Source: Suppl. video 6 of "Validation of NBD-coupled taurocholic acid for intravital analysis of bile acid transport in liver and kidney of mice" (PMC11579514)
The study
The authors attach the fluorophore NBD to the bile acid taurocholic acid (the probe is called 3β-NBD-TCA) and follow it by two-photon microscopy in the liver and kidney of living, anaesthetised mice, with bile acid carriers deleted or inhibited by drugs.

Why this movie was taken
It is the kidney recording from a male Oatp1a/1b cluster knockout mouse given Myrcludex B, an inhibitor of the bile acid carrier Ntcp, intravenously 30 min before imaging; a companion movie shows the knockout without the drug. Green: 3β-NBD-TCA, injected as a 100 µg tail vein bolus a few seconds after recording starts. Red: TMRE, a mitochondrial membrane potential marker. Blue: Hoechst 33258, nuclei. TMRE and Hoechst were injected about 15 min earlier. The compartments analysed are peritubular capillaries, tubular lumen and tubular epithelial cells. Single panel; printed clock from 0.0 to 30.2 min; scale bar 50 µm.

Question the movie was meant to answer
Where in the kidney does the green signal appear after injection, how does it change over time, and do all tubules behave alike?

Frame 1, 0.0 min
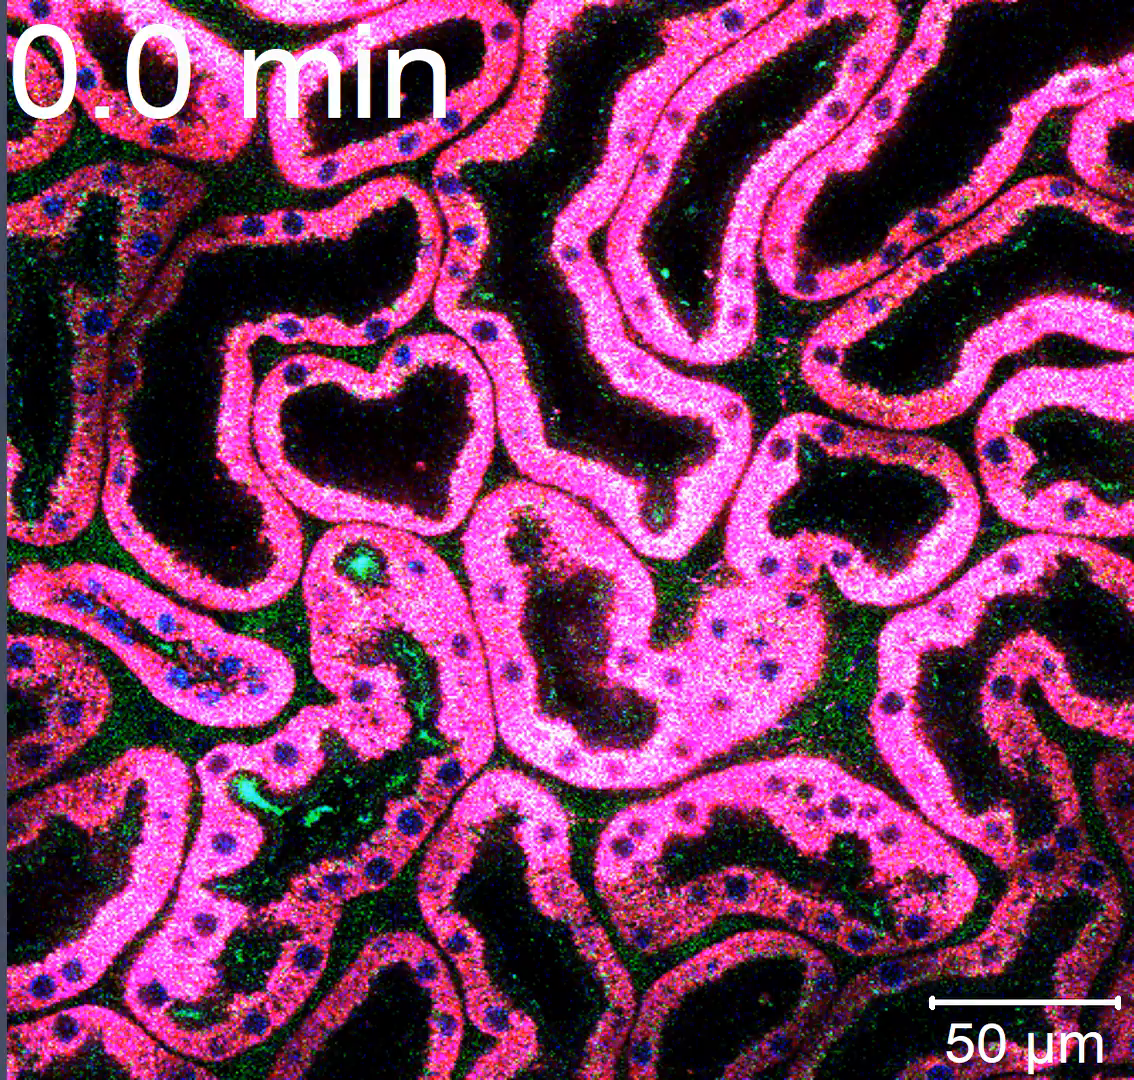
This is the cortex of a living kidney, where plasma filtered at glomeruli runs through tubules whose epithelial cells reclaim solutes and return them to the peritubular capillaries between them. Bile acids are largely albumin-bound, so only the free fraction is filtered. From other work, proximal tubule cells recover it through the apical carrier ASBT and export it basolaterally, probably via OSTα/β. Here the liver's two main uptake routes are disabled, Oatp1a/1b by deletion and Ntcp by Myrcludex B, so 3β-NBD-TCA should linger in blood and load the kidney more heavily. The question is whether it then stays in capillaries, enters tubular fluid, or enters cells, and in which tubules.

The tissue is at baseline. The epithelium holds strong TMRE, showing polarized mitochondria able to power transport, and most lumens are open and dark, as in a perfused, filtering kidney. TMRE differs between and along tubules, probably reflecting segment type or dye delivery. One narrow tubule has nuclei crowded along its lumen, possibly a distal segment. The capillary spaces carry only a faint signal in the probe channel, and a few lumens contain bright strands. With injection still seconds away, these are probably autofluorescence or background rather than probe.

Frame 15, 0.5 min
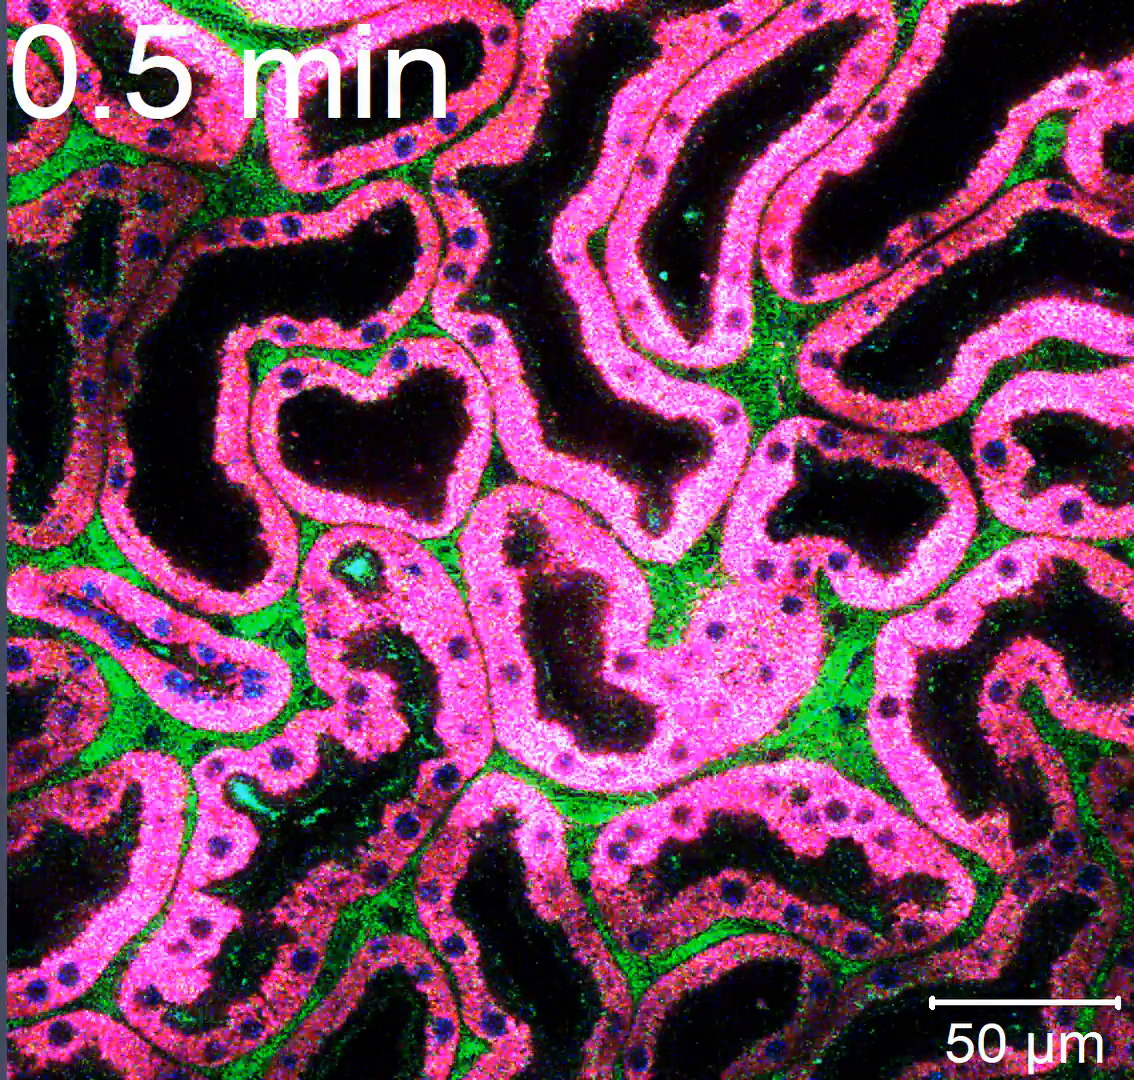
The injected 3β-NBD-TCA has reached the kidney in the blood and is still almost entirely in the peritubular capillaries. It enters some capillaries at about 0.2 min, before neighbouring branches, and by 0.3 min it fills the network between tubules. This staggered filling within seconds fits delivery by flow, with streaks that are probably red cells excluding the probe. The signal looks strongest near 0.3 min and then eases slightly, as expected when a first-pass bolus mixes into the whole blood volume. It nevertheless stays well above baseline, though this movie alone cannot credit that to the blocked liver uptake.

The tubule cells show no clear probe gain and keep their TMRE, so neither rapid basolateral uptake nor early depolarization is evident. The lumens also stay dark: any filtered probe is below detection, probably because albumin holds most of it in plasma and water reabsorption has not yet concentrated the rest. The luminal strands did not brighten with the bolus, supporting their reading as pre-existing background.

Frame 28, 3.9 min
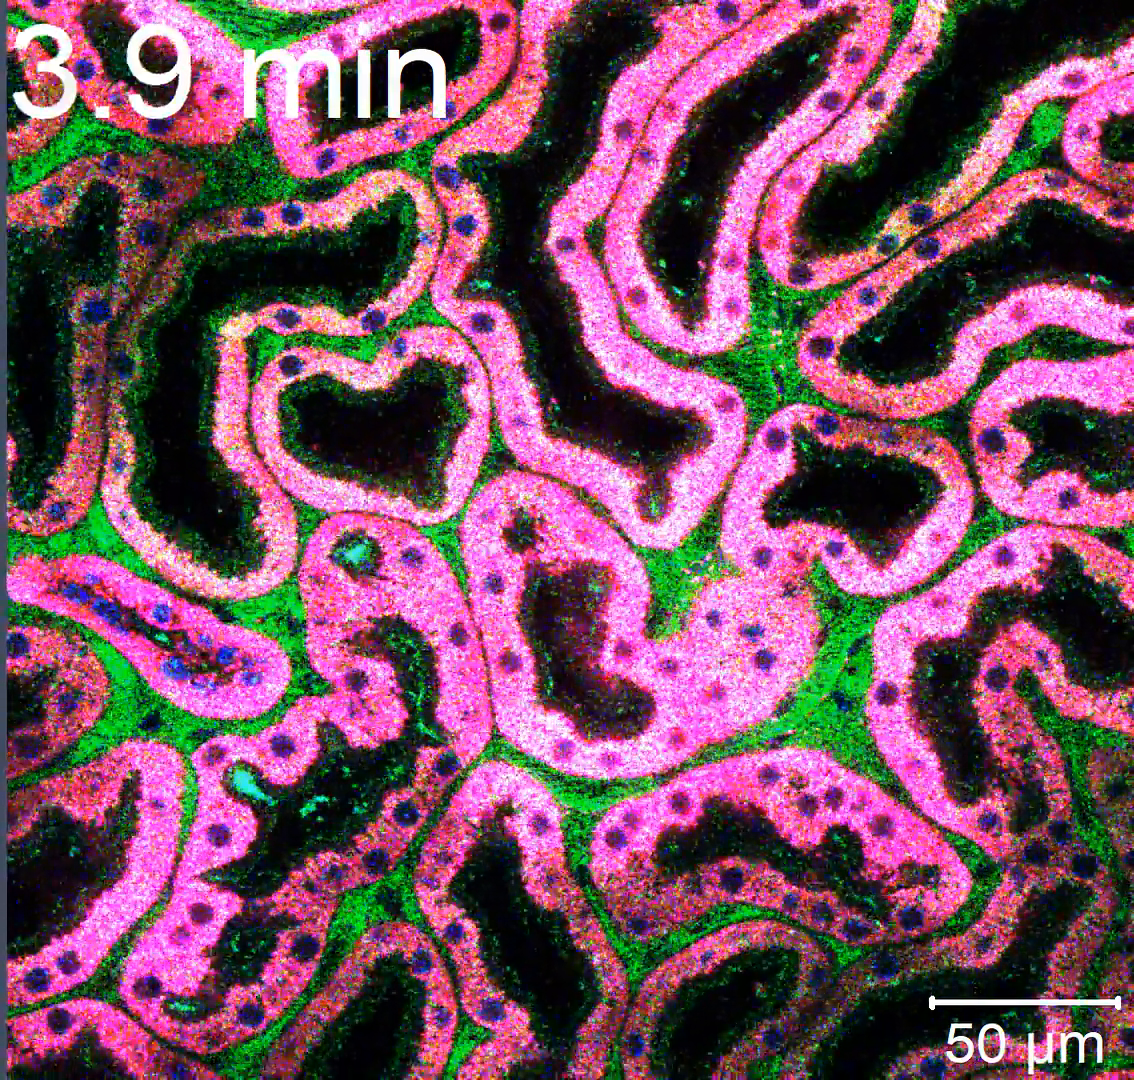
Some tubules are now collecting 3β-NBD-TCA at their apical surface and then in their cells, so filtered probe is probably being captured. A fine rim of probe starts to line the heart-shaped tubule at about 0.9 min. It is clear there and in the curved neighbour by 1.2 min, and follows in the tubule near the field's edge between about 1.6 and 2.6 min. The rim, roughly 4 µm deep, lies just beyond the TMRE-positive cytoplasm, where mitochondria-free brush border would sit. Part of what I called lumen is therefore probably microvilli.

In the curved tubule the rim leads: it is well formed by 1.9 min while the wall has barely changed, and the wall then gains probe clearly by 3.9 min. Lumen centres stay dark. This order favours apical uptake, perhaps through ASBT, over entry from blood, though basolateral uptake or endocytosis of albumin-bound probe is not excluded.

Tubules differ: many walls gain about half as much or less, and the narrow tubule with crowded nuclei gains none although the same blood surrounds it. Early proximal segments, meeting filtrate first, may lead. Capillary probe rises slightly again near 1.2 min, perhaps from continued mixing, and then stands about where it was at 0.5 min, so the supply has not yet fallen. TMRE persists, so mitochondria remain polarized.

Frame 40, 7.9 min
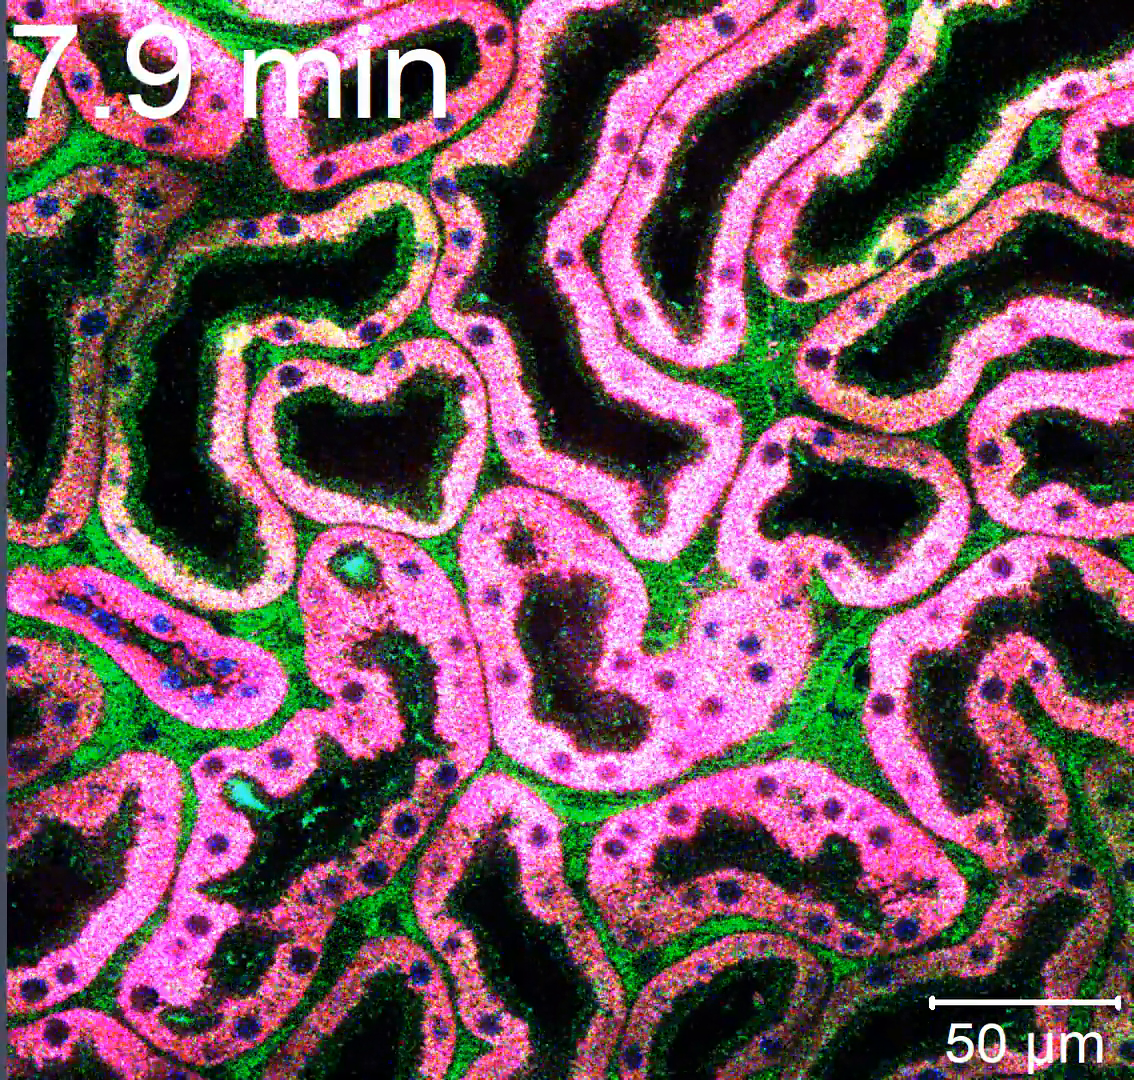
The tubules that began capturing 3β-NBD-TCA are still loading it, so uptake in these cells probably outpaces export back to blood. Since 3.9 min the probe gain in the curved tubule's wall has grown by about 40% and that in the tubule near the field's edge by about two thirds, while both keep TMRE. The rim persists along the curved tubule and its heart-shaped neighbour, and their lumen centres stay dark. This fits continued apical capture of a small filtered supply, although probe retained inside cells by binding would look similar.

The same tubules still lead, but the loop beside the edge tubule is now loading behind them and several other walls gain more modestly. Uptake therefore spreads over minutes. That could reflect different supply or transport capacity, or early segments stripping probe from the fluid before it reaches later ones. The narrow tubule with crowded nuclei shows no gain. Capillary probe has eased only by about a tenth, leaving plasma as a continuing source, and changing streaks in the capillaries suggest blood still flows. No lumen yet shows concentrated probe.

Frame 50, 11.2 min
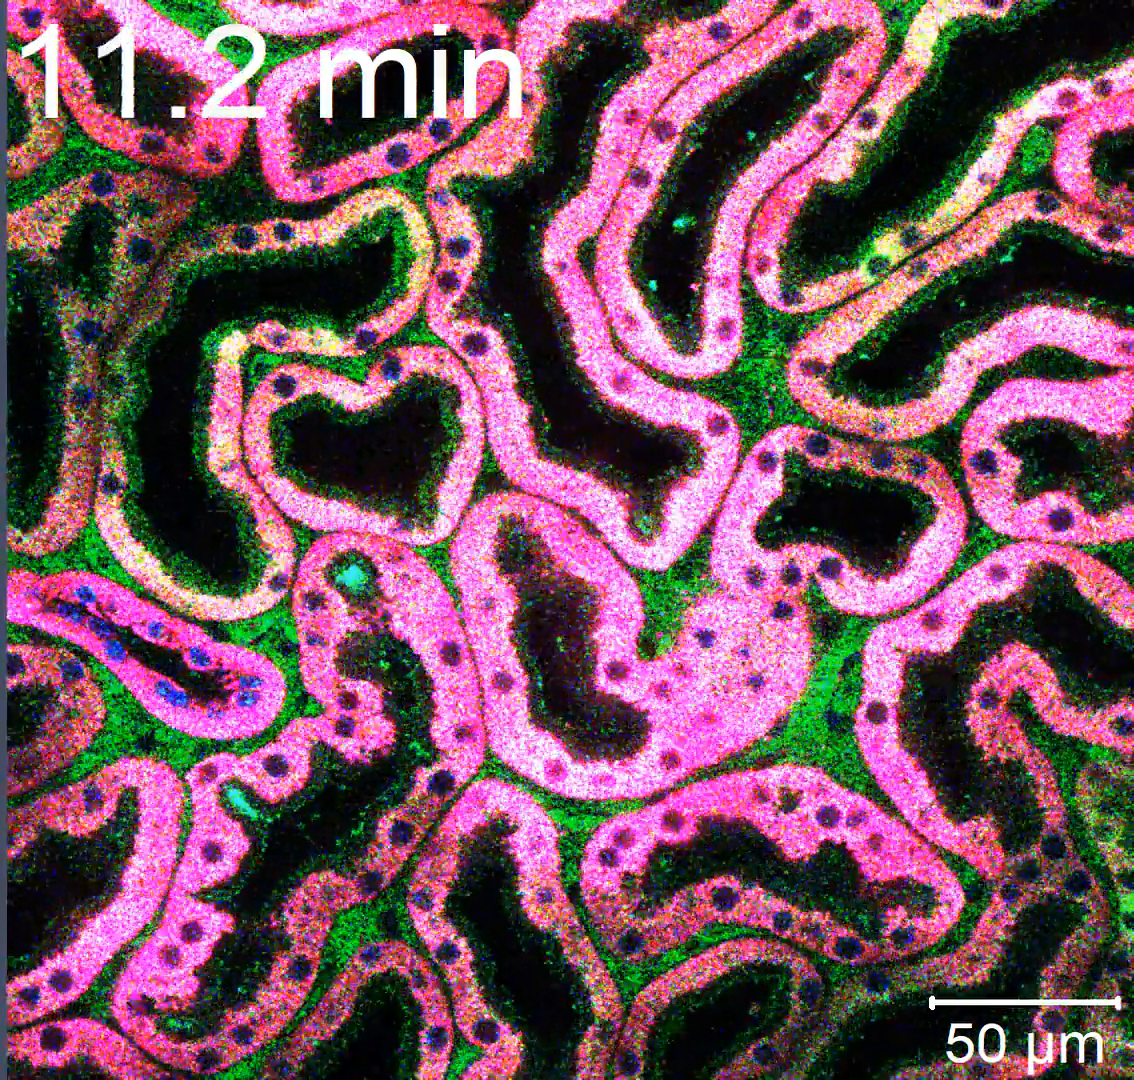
The tubules are diverging: the curved tubule has stopped gaining 3β-NBD-TCA, while the one near the field's edge keeps loading. The curved tubule's wall and apical rim stay at about their 7.9 min level, so entry and exit may nearly balance there, or bound probe may be turning over slowly. The edge tubule's wall gains roughly another fifth over the same three minutes, so net uptake continues in those cells and there is no steady state for the cortex as a whole. The tissue has shifted slightly in depth, bringing different nuclei into view, so small changes in single cells are not reliable.

Several other tubules also carry a faint apical rim, so modest capture is probably shared while cell loading differs. The narrow tubule with crowded nuclei still shows no gain. Capillary probe is lower than at 7.9 min, though the depth shift dims the whole field somewhat and may exaggerate the fall. Lumen centres stay dark and TMRE persists, so polarized cells still face a supply of probe in plasma, without visible luminal concentration.

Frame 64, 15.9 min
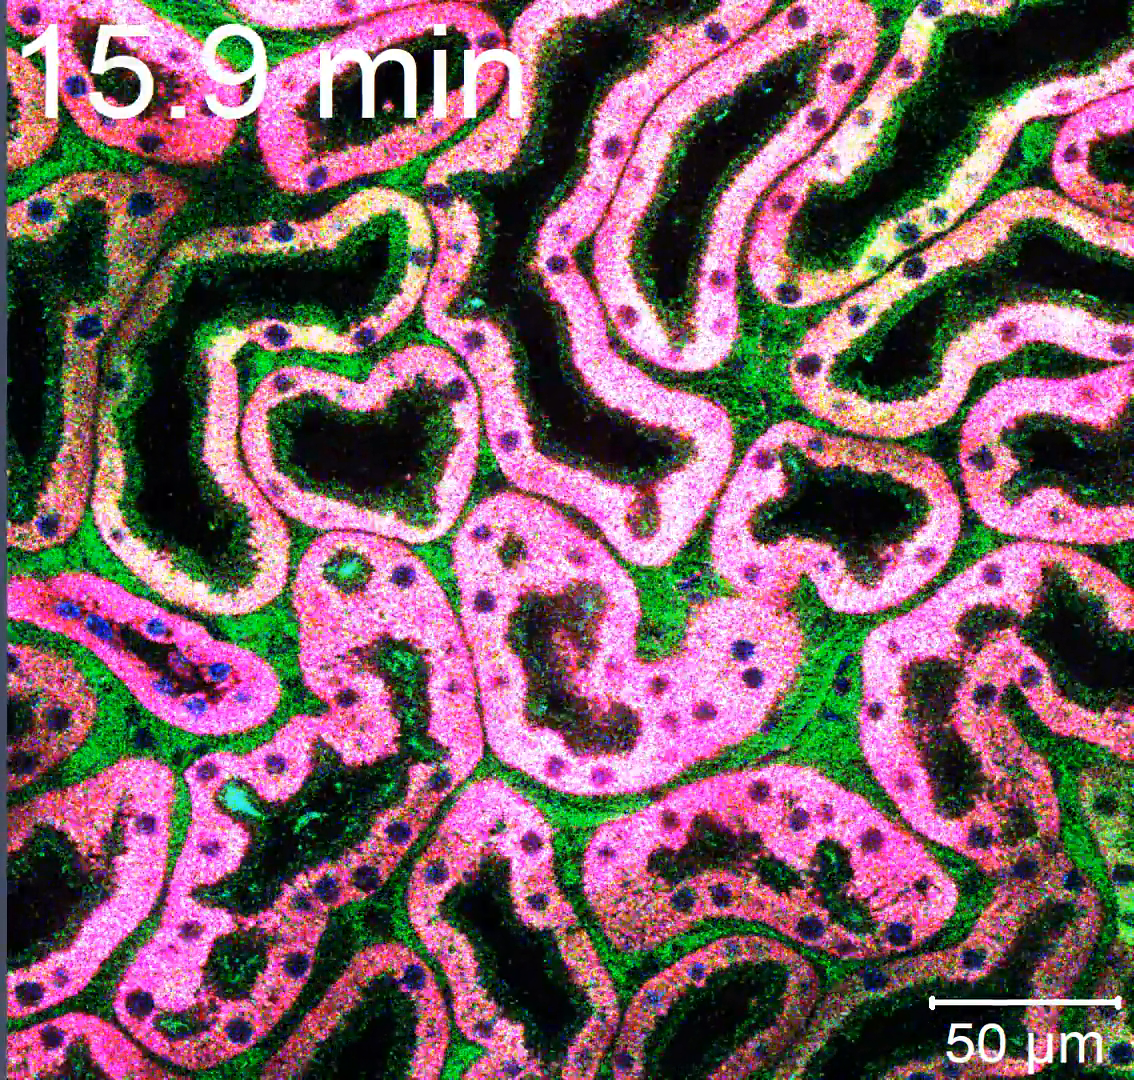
The tubules near the field's edge are still taking in 3β-NBD-TCA, and more of them now take part. The edge tubule's wall gains about another fifth since 11.2 min. The loop beside it gains about two fifths, with probe along a longer stretch of wall, and the next hairpin-shaped tubule also brightens. The curved and heart-shaped tubules, which loaded first, are no higher than they were near 8 min apart from a change small enough to come from the depth shift. Capture therefore advances in late-loading tubules after the early ones have levelled off. Early segments may be passing on more probe once they are full, or the late tubules may simply transport more slowly.

The depth shift also probably explains why some lower lumens look narrower: different nuclei appear with them, so collapse is not needed. The narrow tubule with crowded nuclei still shows no gain. Capillaries remain filled at about their 11.2 min level, with streaks that fit continuing flow, so plasma still supplies probe. Open lumen centres stay mostly dark, and the strands in the lower tubule resemble the pre-injection background. TMRE persists, showing that the cells remain polarized while carrying this load.

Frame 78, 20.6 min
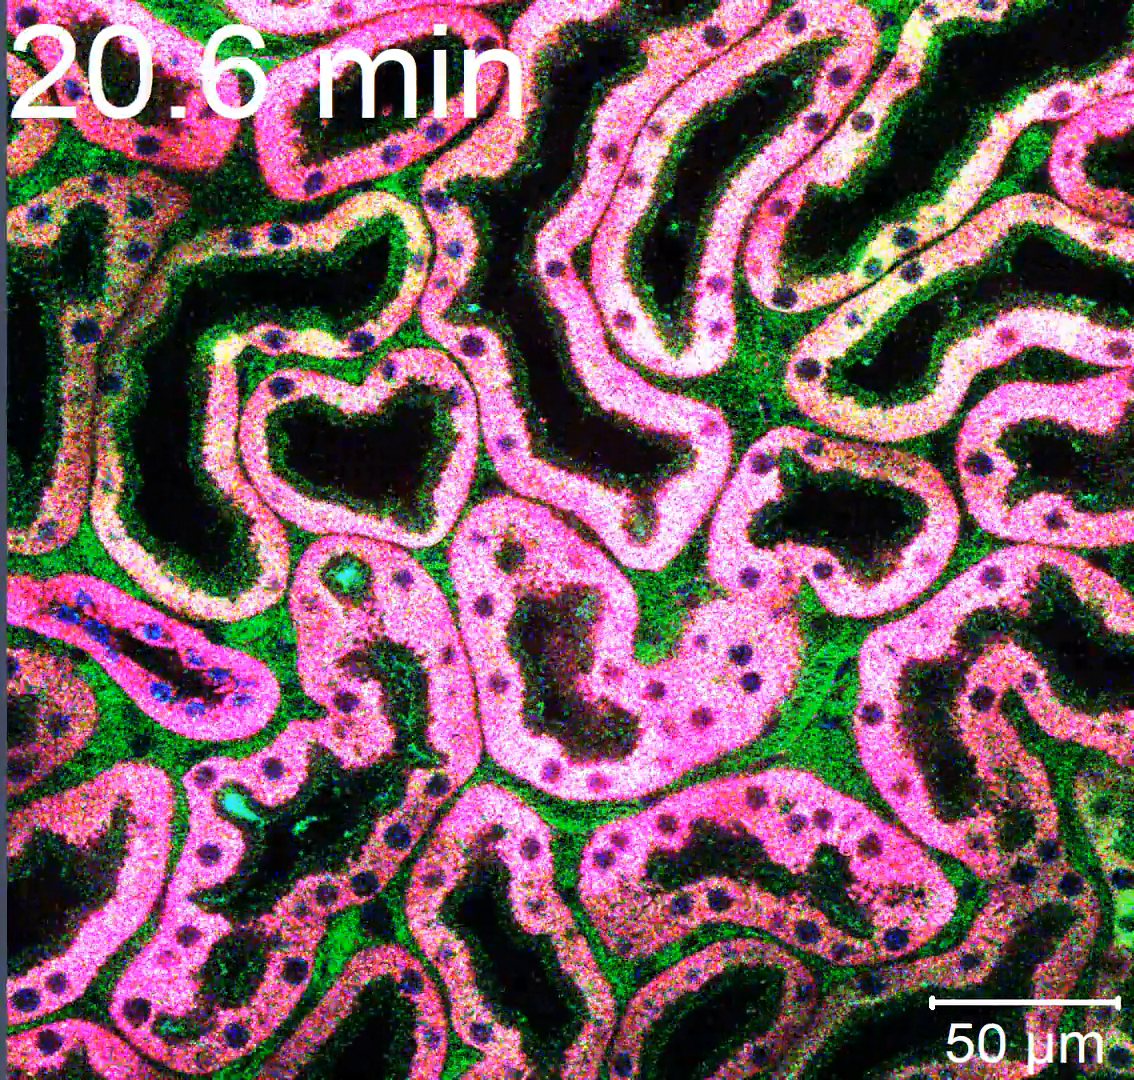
The curved tubule now holds slightly less 3β-NBD-TCA than at 15.9 min, while the tubules near the field's edge continue to gain a little. The curved wall's loss is small and partly within what the depth drift could cause, but it fits entry and exit that now nearly balance, with export perhaps edging ahead as plasma supply falls. The edge tubule, the loop beside it and the hairpin-shaped tubule rise by roughly a tenth or less, so uptake there has slowed without stopping. The apical rim persists along the curved, heart-shaped and edge tubules. Depth has drifted again here, exposing different nuclei in the lower tubules.

Capillary probe looks slightly weaker but remains far above baseline, consistent with slow clearance and a continuing supply. Open lumen centres remain dark, so filtered probe is not visibly accumulating in these segments. The narrow tubule with crowded nuclei still shows no uptake despite the same surrounding blood, which favours a lasting segment difference over delay. TMRE persists in all of these tubules, giving no sign that prolonged exposure has depolarized their mitochondria.

